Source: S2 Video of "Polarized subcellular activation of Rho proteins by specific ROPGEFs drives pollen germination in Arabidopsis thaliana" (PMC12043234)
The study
The authors ask which ROPGEFs, the activators of ROP (Rho of plants) GTPases, act when a pollen grain germinates and forms a tip-growing pollen tube. They film tagged proteins in living pollen and test mutants.

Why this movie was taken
It is one of a set filming different pollen-expressed GEFs in the same way, so that their locations over time can be compared. A pollen grain on solid germination medium in vitro expresses GEF9 fused at its N-terminus to the yellow fluorescent protein mCitrine, under a GEF9 promoter fragment (label: Gef9p::mCit-GEF9). Yellow shows where the tagged GEF9 is. Single panel, confocal, one image every 30 s. The printed clock runs from -15.0 to 5.0 min; time 0 is defined as the first frame with a visibly emerged pollen tube. Scale bar 10 µm. The caption cites Fig 1B, but the main text suggests the images are those of Fig 1A.

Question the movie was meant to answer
Where is GEF9 in the pollen grain before and during germination, and does its distribution change over time?

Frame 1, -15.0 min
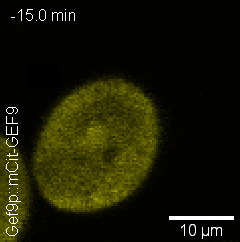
The vegetative cell of an Arabidopsis pollen grain, which normally carries two sperm cells inside it, is preparing to build a tube that would deliver them to an ovule. To germinate, it must turn a hydrated, roughly ellipsoidal cell into a tip-growing one by choosing a site where the wall yields and secretion is concentrated. In growing pollen tubes, ROP GTPases mark such a plasma membrane domain and steer actin, exocytosis and calcium. ROPGEFs switch ROPs on by exchanging GDP for GTP, so where a GEF gathers may show where ROP signalling can start. The movie asks whether GEF9 marks the exit site before the tube emerges, joins later, or stays dispersed.

Fifteen minutes before emergence, the grain has no bulge, and mCitrine-GEF9 is spread through the cytoplasm. It is somewhat stronger in a broad outer zone, microns deep and so too thick to be plasma membrane alone, and in a patch near the centre. The dimmer pockets are probably vacuoles or other organelles that exclude the protein; without markers, neither they nor the central patch can be assigned to a nucleus or sperm cell. No stretch of the cell edge stands out as a polar cap, so GEF9 gives no visible sign yet of a chosen germination site.

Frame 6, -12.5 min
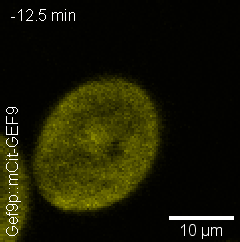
The grain is still unpolarised as far as GEF9 can show: with 12.5 minutes left before the tube emerges, the protein remains cytoplasmic, and no stretch of the cell edge gains signal steadily. The outer zone is somewhat stronger toward one end of the grain, but this bias is broad, was already there at the start and does not sharpen, so it probably reflects where cytoplasm is dense rather than GEF9 docking on the plasma membrane. The grain also keeps its shape, so the wall has not visibly begun to yield.

Inside, the cytoplasm is slowly rearranging. The small GEF9-poor pocket beside the central patch changes outline and drifts about a micron, while the patch itself persists. The pocket is probably a vacuole or other organelle moved by the cytoskeleton, though its shift through the optical section could look similar. A germination site may already be marked by other proteins, which this movie cannot show.

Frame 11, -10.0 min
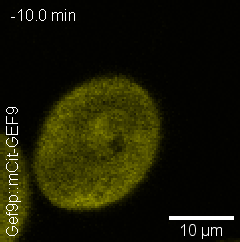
GEF9 remains in the cytoplasm with ten minutes to go, and the grain has still not visibly polarised. The broad enrichment toward one end of the grain neither narrows nor strengthens beyond frame-to-frame flicker, and no stretch of the cell edge gains a lasting cap. Its persistence without sharpening favours a stable difference in cytoplasmic density over progressive recruitment to the plasma membrane. The grain shows no bulge, so turgor has not yet visibly pushed the wall outward at any exit point.

The cytoplasm keeps shifting gently. The central patch and the neighbouring GEF9-poor pocket stay side by side but move by roughly a micron. The pocket fades and returns within a minute, which fits a small organelle moving or tilting through the optical section better than one dissolving. If GEF9 does mark the exit site, it has not done so visibly yet; ROP activation by other GEFs cannot be judged here.

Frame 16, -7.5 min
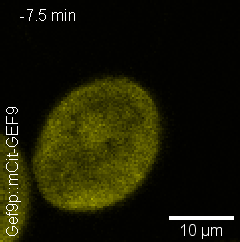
GEF9 is still held in the cytoplasm 7.5 minutes before emergence, so any choice of exit site by this cell is not yet visible in this protein. The broad enrichment toward one end of the grain stays diffuse and in the same place, and no part of the cell edge builds a lasting cap. The grain also shows no bulge, so the wall is not visibly giving way.

The main change is internal. The GEF9-poor pocket stays distinct for about a minute, then shrinks and loses contrast, leaving a small, faint remnant close to the central patch, which persists. A vacuole or other organelle is probably moving out of the optical section, though it could also be shrinking or changing shape; one plane cannot separate these. This mobility suggests active cytoplasmic transport, but it has no visible link to GEF9 polarising. If GEF9 does accumulate at the exit site, it must do so later than this.

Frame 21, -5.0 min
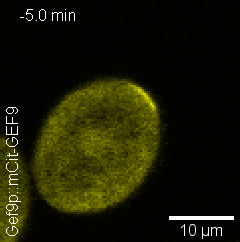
GEF9 has now polarised. Over about two minutes it moves from a purely cytoplasmic distribution to a thin cap 5-6 µm long at one end of the grain. The edge there starts to gain signal around -7.0 min, shows a faint line at -6.5 min, is clear by -6.0 min and strengthens through -5.0 min. Unlike the broad outer zone, the cap hugs the cell edge, which fits docking at the plasma membrane. Such speed favours recruitment of existing GEF9 over local synthesis, probably through membrane receptors or lipids; in pollen tubes a receptor-like kinase binds a related GEF, GEF12, and brings it to the membrane (PMC3871813). In a companion film of one grain, GEF9 without its C-terminus forms no such cap, so that region may be needed for docking.

The cap forms roughly opposite the diffuse enrichment, so that earlier bias did not foreshadow it. The opposite end dims by about a tenth, but one optical plane cannot show whether it supplied the cap, and only a few per cent of the signal in this section sits in the cap.

The central patch begins to retreat from the cap, by about 1 µm since -6.0 min. The wall has not bulged, so GEF9 gathers before visible outgrowth. This is probably near the future exit site, where it could activate ROPs, but neither emergence nor ROP activity is shown yet.

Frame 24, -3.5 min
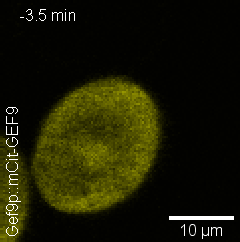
GEF9 leaves the membrane cap almost as fast as it joined, and before any tube is visible. The cap is clearly weaker by -4.5 min, lost as a distinct line by -4.0 min and still absent at -3.5 min, so GEF9's polarisation is a transient pulse lasting roughly two minutes at half strength. Bleaching is unlikely, because the cytoplasmic signal does not fall. A focus shift is also unlikely to explain it, since the edge there is as crisp as before the cap formed and the rest of the outline is unchanged.

In place of the cap, GEF9 fills a broad, microns-deep zone of cytoplasm at the same end. The enrichment moves inward, peaking 1-2 µm deep as the cap fades and 2-4 µm deep by -3.5 min. The deep zone gains several times more signal than the edge loses, so release from the membrane cannot account for all of it; dense cytoplasm is probably gathering there too. In other Arabidopsis pollen, vesicles gather transiently beneath the future exit site minutes before germination (PMC4404733). The central patch has retreated a further 1-1.5 µm from that end.

Release could come from phosphorylation, loss of a membrane partner or feedback from active ROP; this movie cannot distinguish them. Without a clear bulge, GEF9 may help start a domain that other proteins then maintain, but that is a guess.

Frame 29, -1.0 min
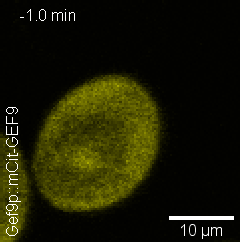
GEF9 stays off the membrane in the final minutes before emergence. No cap re-forms at the presumed exit end, where the protein remains in a deep cytoplasmic zone that loses some of its strength at the former cap position and is now more evident along the two flanks. The absence of a cap for about three minutes makes the earlier pulse look like a completed event, although a cap in another plane cannot be excluded. If this end is the exit site, continued GEF9 enrichment at the membrane is not needed right up to emergence; other GEFs or already active ROPs could hold the domain. In a companion film of a different grain, a reporter made to show active ROP keeps a line at the membrane up to emergence, which fits the second idea.

The interior keeps reorganising. The central patch moves nearly 2 µm farther from that end, about 4 µm in all since the cap appeared, and becomes more compact, leaving a wider GEF9-poor region ahead of it. In other Arabidopsis pollen, the vegetative nucleus and its microtubule cage shift away from the germination site as actin builds a collar there (PMC11211427). The patch could lie in or around that nucleus, but this is a guess, and a shift through the optical section could contribute. The wall still shows no clear bulge one minute before emergence.

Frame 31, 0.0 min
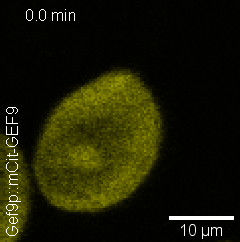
The grain has begun to germinate: turgor is probably now pushing the wall outward at a site that has softened enough to yield. The first hint is a slight pointing of the outline at -0.5 min, and by 0.0 min a blunt bulge stands roughly 1 µm beyond the former edge. It forms at the same end as the GEF9 cap but not squarely on it: its centre lies roughly 4 µm along the edge from the middle of the cap, so bulge and cap overlap only in part. The brief cap therefore marked the exit region about six minutes ahead of outgrowth, without fixing the exact point where the wall gives way.

GEF9 enters the bulge with the cytoplasm. Its strongest signal lies just beneath the new tip and continues along one adjoining flank, but no thin membrane line returns. The cytoplasm there is probably dense with secretory material feeding the tip, so the signal need not mean that GEF9 is being recruited again. Other GEFs or already active ROPs could be directing growth, though neither is labelled. The central patch stays behind, with no clear move toward the exit.

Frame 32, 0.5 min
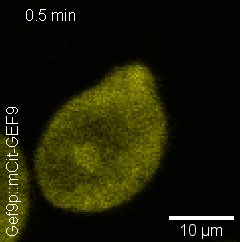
The bulge is becoming a tube: the outgrowth has narrowed into a blunt cone that reaches about 2 µm farther than 30 s earlier. This burst probably means that turgor is stretching a wall patch that has softened, while secretion supplies new membrane and wall material. The whole grain also shifts by under 1 µm and pivots by a few degrees as the cone appears, perhaps because the outgrowth pushes against the surrounding medium. Once this pivot is allowed for, the cone extends along much the same axis as the bulge, so the apparent sideways swing of the tip is no evidence that the cell is changing its growth direction.

GEF9 follows the cytoplasm into the cone and is strongest in a diffuse spot about 3 µm wide, centred roughly 2 µm behind the edge of the apex. It does not form a thin line at the cell edge, so dense apical cytoplasm explains it better than renewed membrane docking, though weak docking could be hidden. The central patch stays in the grain body.

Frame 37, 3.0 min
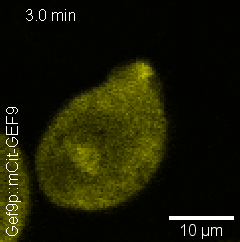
GEF9 is now concentrating at the tip of the young outgrowth, even though the outgrowth has almost stopped advancing. After the burst at emergence, the cone lengthens by only about 0.5 µm up to 1.0 min and no further by 3.0 min; a small sideways shift of the tip is partly the grain still settling. Turgor and wall yielding are not yet sustaining steady tip growth.

The diffuse GEF9 spot brightens to more than twice the grain average by 1.0 min. It then tightens from about 3 to 2 µm across and comes to lie close to one side of the apex, while the cytoplasm behind it and on both sides of the cone becomes relatively dim. This contrast suggests local retention at the apical membrane or on secretory vesicles beneath it, rather than dense cytoplasm alone. The focus is deeper than the earlier thin cap. In a companion film, GEF9 lacking its C-terminus forms no early cap yet still gathers at the tip, as a broader zone, so tip enrichment need not depend on the docking that made the cap. In other Arabidopsis pollen, vesicles accumulate at the end of the bulge at this stage (PMC4404733). GEF9 could be helping to re-establish ROP signalling at the new tip, but activity is not shown.

The central patch grows more distinct but stays in the grain.

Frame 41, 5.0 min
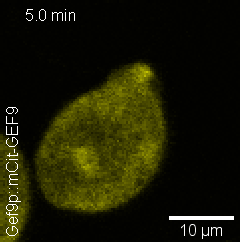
GEF9 stays concentrated at the tip, but the young tube is pausing. The focus persists in every frame against the same side of the apex, staying about 2 µm across and nearly as bright. The apex does not advance; its shift of less than 0.5 µm matches a small drift of the whole grain. GEF9 at the tip is therefore not enough by itself to drive elongation over these minutes. The pause need not be a failure: in other in vitro work, Arabidopsis tubes typically grow slowly for the first tens of minutes, and vesicles accumulate at the bulge tip before rapid growth begins (PMC4404733). Whether this tube later switches to rapid growth is not shown, and neither secretion, wall loosening, calcium nor ROP activity is labelled.

Persistence through the pause favours continued retention at the apical membrane or on vesicles beneath it, though it cannot separate the two. Inside the grain, the central patch stays put, and a diffuse patch along one flank becomes slightly more distinct, probably cytoplasm rearranging. In other Arabidopsis pollen the vegetative nucleus enters only once the tube is tens of microns long (PMC11211427), so a patch that stays behind would fit if it belongs to that nucleus.

In this grain, then, GEF9 marks the exit region briefly about six minutes before outgrowth, disperses, and gathers again at the tip after emergence.

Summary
A pollen grain germinates by choosing a membrane site, softening the wall there and letting turgor and secretion push out a tube. ROP GTPases organise such domains in growing tubes, and GEFs such as GEF9 activate them. From -15 to about -7 min, mCitrine-GEF9 was cytoplasmic, with a broad bias toward one end that never sharpened. A thin cap, faint at -6.5 and clear by -6.0 min, then built up over about two minutes at the opposite end, probably by docking on the plasma membrane. The cap peaked near -5.0 min and was lost by -4.0 min, leaving GEF9 in a deep cytoplasmic zone, while a central patch retreated about 4 µm from that end. The wall pointed slightly at -0.5 min and bulged at 0 min, about 4 µm along the edge from the cap's centre. The bulge became a cone by 0.5 min as the grain pivoted slightly, with GEF9 diffuse behind its apex. By 3.0 min GEF9 had tightened into a focus at the tip, which persisted to 5.0 min although elongation had almost stopped. ROP activity was not imaged.

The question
The movie answers the question clearly for distribution in this grain, and only partly for mechanism. GEF9 is mainly cytoplasmic before germination (-15.0 and -7.5 min), gathers briefly at the future exit end (about -6.5 to -4.5 min, strongest near -5.0), and is dispersed again by -3.5 min. It enters the outgrowth with the cytoplasm (0 to 0.5 min), then concentrates at the tip (3.0 to 5.0 min). So its distribution does change, and the first accumulation precedes visible emergence by about six minutes. The cap marks the exit region rather than the exact point, since bulge and cap overlap only in part. One optical plane cannot exclude a cap elsewhere between -4.0 and 0 min, or separate membrane from vesicles beneath it. One grain cannot show how typical this timing is.

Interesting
1. GEF9 leaves the membrane about four minutes before outgrowth. It may start a ROP domain that other proteins maintain; in a companion film of another grain, an active-ROP reporter keeps a membrane line up to emergence. I am fairly sure of the loss in this plane, but unsure of its meaning. Imaging GEF9 and the active-ROP reporter together in z-stacks would test it, as would GEF9 mutants altered at phosphorylation sites.

2. The late GEF9 focus sits on one side of the apex while the tube pauses. Such a slow first phase, with vesicles gathering at the tip, is usual in Arabidopsis pollen (PMC4404733). A companion grain with GEF9 lacking its C-terminus forms no cap yet still enriches at the tip, more broadly, so cap and focus may form in different ways. The offset is clear, its role a guess. Longer movies could ask whether growth resumes toward the focus; vesicle markers and photobleaching recovery would test its nature.

3. The central patch starts to retreat from the exit end as the cap forms, and has moved about 4 µm by -1.5 min. The vegetative nucleus is known to shift away from the germination site in this way (PMC11211427), so the patch may lie in or around it. I am fairly sure it moves, though a shift through the section could contribute, and unsure what it is. Nuclear and sperm-cell markers would identify it; actin and microtubule inhibitors would test transport.

